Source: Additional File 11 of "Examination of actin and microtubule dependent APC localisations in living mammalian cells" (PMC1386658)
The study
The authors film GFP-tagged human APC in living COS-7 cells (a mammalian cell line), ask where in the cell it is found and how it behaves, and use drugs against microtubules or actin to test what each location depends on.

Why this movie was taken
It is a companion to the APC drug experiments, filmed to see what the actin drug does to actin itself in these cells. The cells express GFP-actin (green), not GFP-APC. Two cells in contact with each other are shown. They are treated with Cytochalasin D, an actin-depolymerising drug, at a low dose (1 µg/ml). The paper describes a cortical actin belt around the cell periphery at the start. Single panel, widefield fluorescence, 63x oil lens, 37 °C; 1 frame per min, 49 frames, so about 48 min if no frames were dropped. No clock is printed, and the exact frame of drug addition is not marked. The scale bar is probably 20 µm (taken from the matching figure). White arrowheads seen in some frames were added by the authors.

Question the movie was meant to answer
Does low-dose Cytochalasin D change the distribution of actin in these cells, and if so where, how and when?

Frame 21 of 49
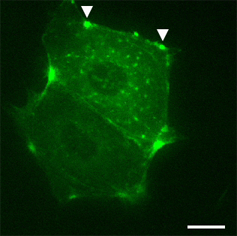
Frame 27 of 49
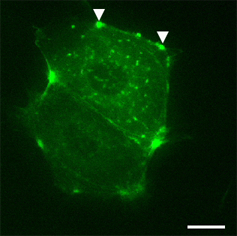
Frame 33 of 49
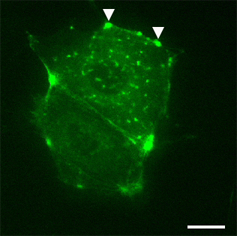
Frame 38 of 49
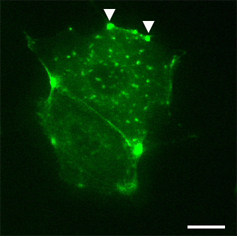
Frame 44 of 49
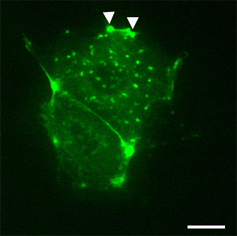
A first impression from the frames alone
Both neighbours of the side belt let go within a few minutes, as if one failure released them. Seen: the second marked focus and the dense contact-end focus lie at opposite ends of the same side belt. The contact end speeds up at about frames 29-31 and the second focus starts at about frames 31-33. Each moves away from the side belt, which is left parted from both. Inference: the side belt may have been the counter-load holding both foci, so its uncoupling would release both at once. Anchor failure would then be a network event, not several independent adhesions weakening. A dose of drug reaching a common threshold everywhere could give the same timing.

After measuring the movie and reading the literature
Two edge foci leave side belt minutes apart
In one cell given a low dose of an actin drug, the two actin clumps at the ends of one stretch of the cell rim both pull away from it within about three minutes, but the closeness in time is not more than chance could give, so one shared failure is possible but not shown.

Two tests that the single-failure idea needs, cutting the side belt and imaging its adhesions, cannot be run on this movie. The one that could, whether the two onsets are closer than chance, did not support it. All that follows is one pair of foci in one cell.

Low-dose cytochalasin D weakens the actin rim of these cells, and bright corner foci slide as pieces of rim shorten. The first reader saw the two foci at the ends of the right-hand side belt leave it within minutes and proposed that one failure freed both.

The departures are real. Along the belt's axis the upper focus starts moving away at frame 29.5-29.75 and the contact-end focus reverses away at 28.25-29.75, in opposite directions, whichever fit window is used. Sideways onsets are less certain, and a kink detector separates the foci by 3 min, frames 27 and 30. Both gaps then widen, and the side belt is parted at both ends. Interior spots do not jump.

Loss of a shared load would look like this, and the first focus brakes at frame 29, as it might if the upper focus stopped resisting. But random shifts bring kinks of these two foci equally close in 23% of cases and within a frame in 57%; 5 of 21 pairs of foci have onsets within five minutes; and a focus not connected to the belt changes slightly at 28.5-30 in most windows.

Mechanically the evidence is mixed. The middle of the belt moves at most 0.27 µm along its axis and its marked upper stretch keeps its length, which suggests it is held there and would not pass a release between ends. Each end also weakens beforehand. Against my reading, the belt's lower free end retracts about 11 µm afterwards, so that part was under tension. The upper focus's first movement fits a pull from the top belt (18 degrees) little better than recoil from the side belt (21 degrees); only later does it head clearly for the first focus. The top belt was already shortening from frame 20, first at one end and then the other.

I favour separate detachments during one regional retraction (50%), with a single failure at 15%; the cause is untested. The paper reports breakage and contraction and Figure 8A-D pictures this cell, but it does not discuss the timing. The other cytochalasin movie cannot test it. That bundles under tension retract when cut is known. A cut of the side belt with an adhesion marker, imaged every few seconds in many cells, would decide.

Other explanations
A, the first reader's: the side belt was the counter-load and one failure freed both. About 15%. For: opposite along-axis onsets within about 1.5 frames; CR reverses from moving toward the belt; retraction of the lower free end shows tension there. Against: coincidence not beyond chance, no axial recoil in mid-belt, earlier weakening at each end, CR sliding 1-3 min before F2. CR's direction is uninformative: 54, 53 and 41 degrees off away-from-belt, the other contact end and the lower corner. The weaker claim that the belt loaded each end is plausible but untested.
B, a common drug threshold. About 10%. Against: full-track onsets spread over about frames 6-40. Local thresholds remain possible.
C, coincidence. About 22%. 5 of 21 pairs have onsets within 5 frames. LL, not connected to the side belt, also has a small y change at 28.5-30 in four of five windows, and CL has a kink coinciding with CR's at frame 38.
D, tracking or stage artefact. Under 3%. Two trackers agree and interior spots are still.

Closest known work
PMC1386658 (source; opened), the nearest: same cell and event, breakage then contraction. Left as new: the timing at the two ends of the side belt and the stationary middle, in one cell.
PMC4559901 (opened, passages): laser-cut central and peripheral stress fibres retract. Same: cut bundles under tension retract. Differs: deliberate cuts, no cytochalasin; the passages read do not test two foci freed together.
PMC12386929 (opened, passages): partial cytochalasin D or latrunculin leaves small margin adhesions. Same: attachments persist at the margin under drug. Differs: no focus tracking or onset comparison.
PMC4352062 (not opened; abstract opening seen): tension differs between actin bundles.
Laser-cutting work on connected stress-fibre networks was searched for and not retrieved; recalled only, a lead.

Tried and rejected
Stage or focus jump at 29-31: rejected, interior spots still. Onset from total displacement (F2 32.5, CR 27.5): kept only for comparing foci, because each focus moves on two axes with different onsets. Sideways onsets as precise numbers: dropped after the window test. Windowed onsets of control foci vary widely, so a match at 29-30 in one window means little in either direction. Threshold onset detection fired repeatedly and was not used. F2's final direction as evidence for a top-belt pull at onset: dropped (18 versus 21 degrees). The idea that the whole side belt is pinned: narrowed to its middle and upper part, since the lower end retracts. F2 also drifts about 1 µm left at frames 16-22 before release. Weak targets: mid-top spot merges with F2 after frame 41, bottomR is diffuse, CR is a changing patch.

